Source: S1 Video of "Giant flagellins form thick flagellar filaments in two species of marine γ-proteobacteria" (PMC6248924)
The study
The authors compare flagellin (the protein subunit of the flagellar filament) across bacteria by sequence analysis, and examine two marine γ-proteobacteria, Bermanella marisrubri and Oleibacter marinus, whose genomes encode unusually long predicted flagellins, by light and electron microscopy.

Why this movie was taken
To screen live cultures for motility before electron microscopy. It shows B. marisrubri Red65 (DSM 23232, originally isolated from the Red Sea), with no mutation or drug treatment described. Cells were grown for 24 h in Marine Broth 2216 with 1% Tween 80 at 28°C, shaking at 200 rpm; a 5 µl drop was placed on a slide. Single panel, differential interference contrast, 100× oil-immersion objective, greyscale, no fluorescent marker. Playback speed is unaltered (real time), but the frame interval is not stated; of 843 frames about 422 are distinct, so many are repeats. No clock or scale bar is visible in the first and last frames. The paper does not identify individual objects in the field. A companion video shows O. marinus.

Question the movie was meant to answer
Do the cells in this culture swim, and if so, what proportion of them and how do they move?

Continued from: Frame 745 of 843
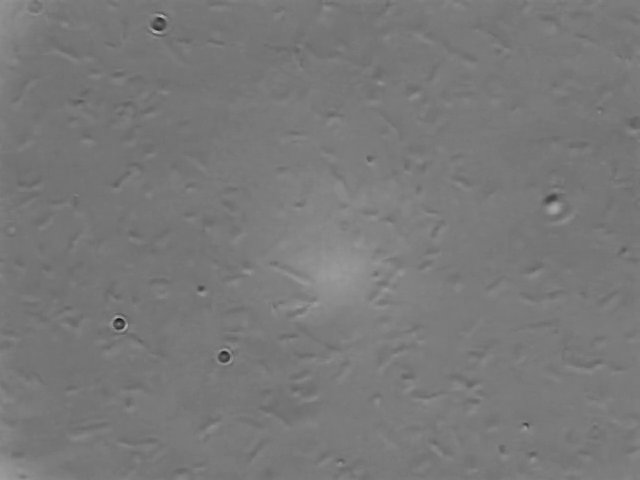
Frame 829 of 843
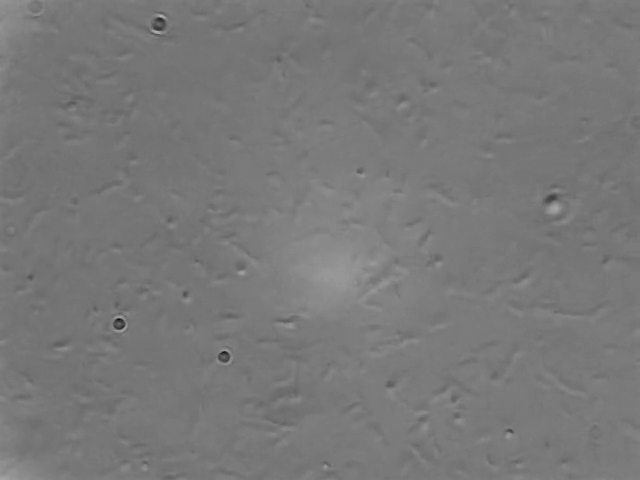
Two clear runs frame a slower separation near the field's centre. On one side, a long slender cell moves along its own axis against the drift for about three body lengths before it blurs beside a small ringed body. Later, a slender cell near the upper edge slides steadily with the current along its own axis for about three body lengths while a compact cell next to its path hardly moves. Flagella are the likely cause of both.

The two cells that formed a V now part, and the slender one may be swimming slowly. It advances roughly a body length along its own axis, away from the long rod that was once the clump, in fairly even steps while its tilt rocks back and forth. Neighbouring compact cells drift about a third as far on a different heading, so weak or intermittent thrust is possible. Shear, another flow layer or Brownian sliding along the easier long axis could also contribute. The long rod stays rod-like but shorter, then barely travels, so my statement that the pair drifts together was wrong beyond the last interval, and a lasting joint is now unlikely.

On the other side of the centre, the cluster of compact spots gives way to slanted, parallel long outlines with little travel. Overlapping rods tipping or entering focus explain this better than cells assembling.

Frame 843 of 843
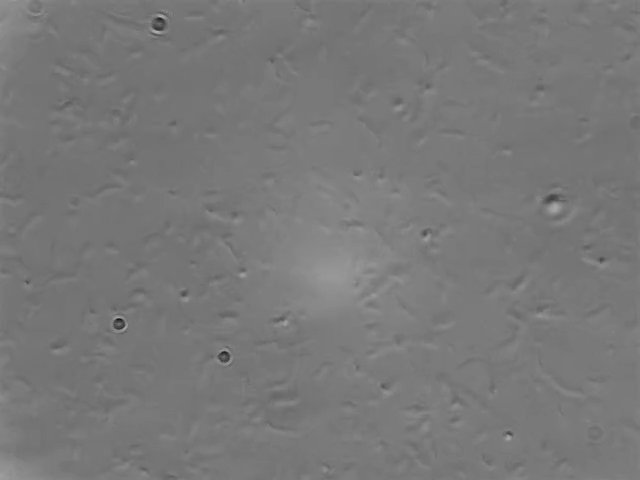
One cell is still swimming as the movie ends. The slender cell near the upper edge keeps gliding along its own axis with the current, adding two to three body lengths to its run, while in-focus compact cells around it creep by a small fraction of a body length. Only flagellar thrust readily explains that difference.

Tipping accounts for the other changes. To one side of the field's centre, a slender slanted cell shortens almost in place to a dark, compact spot, so it has probably turned end-on. Farther out on that side, a long curved outline breaks into shorter pieces, so it was more likely several aligned cells than one filament; division would not be this fast.

Taken together, the movie shows that this culture swims. Slender cells run straight or gently curved for several body lengths along their own axes, with and against the drift. About five such runs can be picked out at any one time among 110–130 visible outlines, so at least some 4–5% of cells were swimming; blurred, slow or end-on swimmers would raise that figure. The filaments themselves cannot be seen, so their length and the role of the long flagellins remain untested.

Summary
*Bermanella* cells would swim by rotating long flagellin filaments, and at this scale they coast almost nowhere once thrust stops, so a straight run through slowly drifting neighbours implies continuing propulsion. Such runs occur throughout the movie. Clear examples are at 113–147 (past the prominent rod), 281–323 (against the drift, from near the centre), 283–305 (about seven body lengths below the ringed bodies), 463–493, 617–643, 701–745 and 803–843. Swimmers typically covered about a third of a body length per distinct frame, some forty times the drift. Most sharp cells instead rode a slow current: from frame 1 to 843 the prominent rod, the former "clump" and the compact cell by the large ringed body probably each moved three to four rod lengths on a similar heading. Cells also tipped between rod-like and compact outlines; the "clump" opened into a long rod or joined pair (411–501), which Brownian rotation or shear can explain. Times are frame numbers because the interval is unknown, and time seems to be skipped near 273–281 and 579–587. The small ringed bodies are marks in the optics.

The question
Yes, cells in this culture swim. They move along their own long axes on straight or gently curved paths, the longest followed for about seven to ten body lengths, until they leave focus or the field. Runs go both with and against the drift at similar speeds, which flow at another depth cannot explain. About five runs can be followed at any one time among 110–130 visible outlines, so at least some 4–5% of cells were swimming at a given moment. This is a minimum: faint, slow or vertically moving swimmers are missed, and nearly all runs found lie close to one axis, probably because this contrast method hides rods lying across it. No reversal or motor-driven turn could be established. Speed in micrometres per second, flagellar number and the effect of flagellin length cannot be determined.

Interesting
1. Swimmers share the drop with many drifting cells. Motility may vary between cells, perhaps through flagellar expression, filament loss or low energy after 24 h. I am confident of the contrast, but not of its cause. Tracking cultures of different ages, then staining flagella and membrane potential, would test this.

2. Cell length seems to vary, and some compact outlines are probably long cells or joined pairs seen end-on (the "clump", 411–501). Others are two cells: one long outline that grew from a compact cell (593–617) later broke apart (621–629), as if one cell had slid off another. Incomplete separation or filamentation could alter swimming. I am fairly sure about tipping and unsure about septation. Membrane staining with depth stacks would distinguish long cells from pairs.

3. A slender cell formed a V with the former clump, rocked, then parted slowly (653–829). This could be weak adhesion, intermittent flagellar torque or mere overlap at different depths. My confidence is low. Fast three-dimensional imaging, with and without a motor inhibitor matched to its driving ion, or with a non-flagellated mutant, would help.

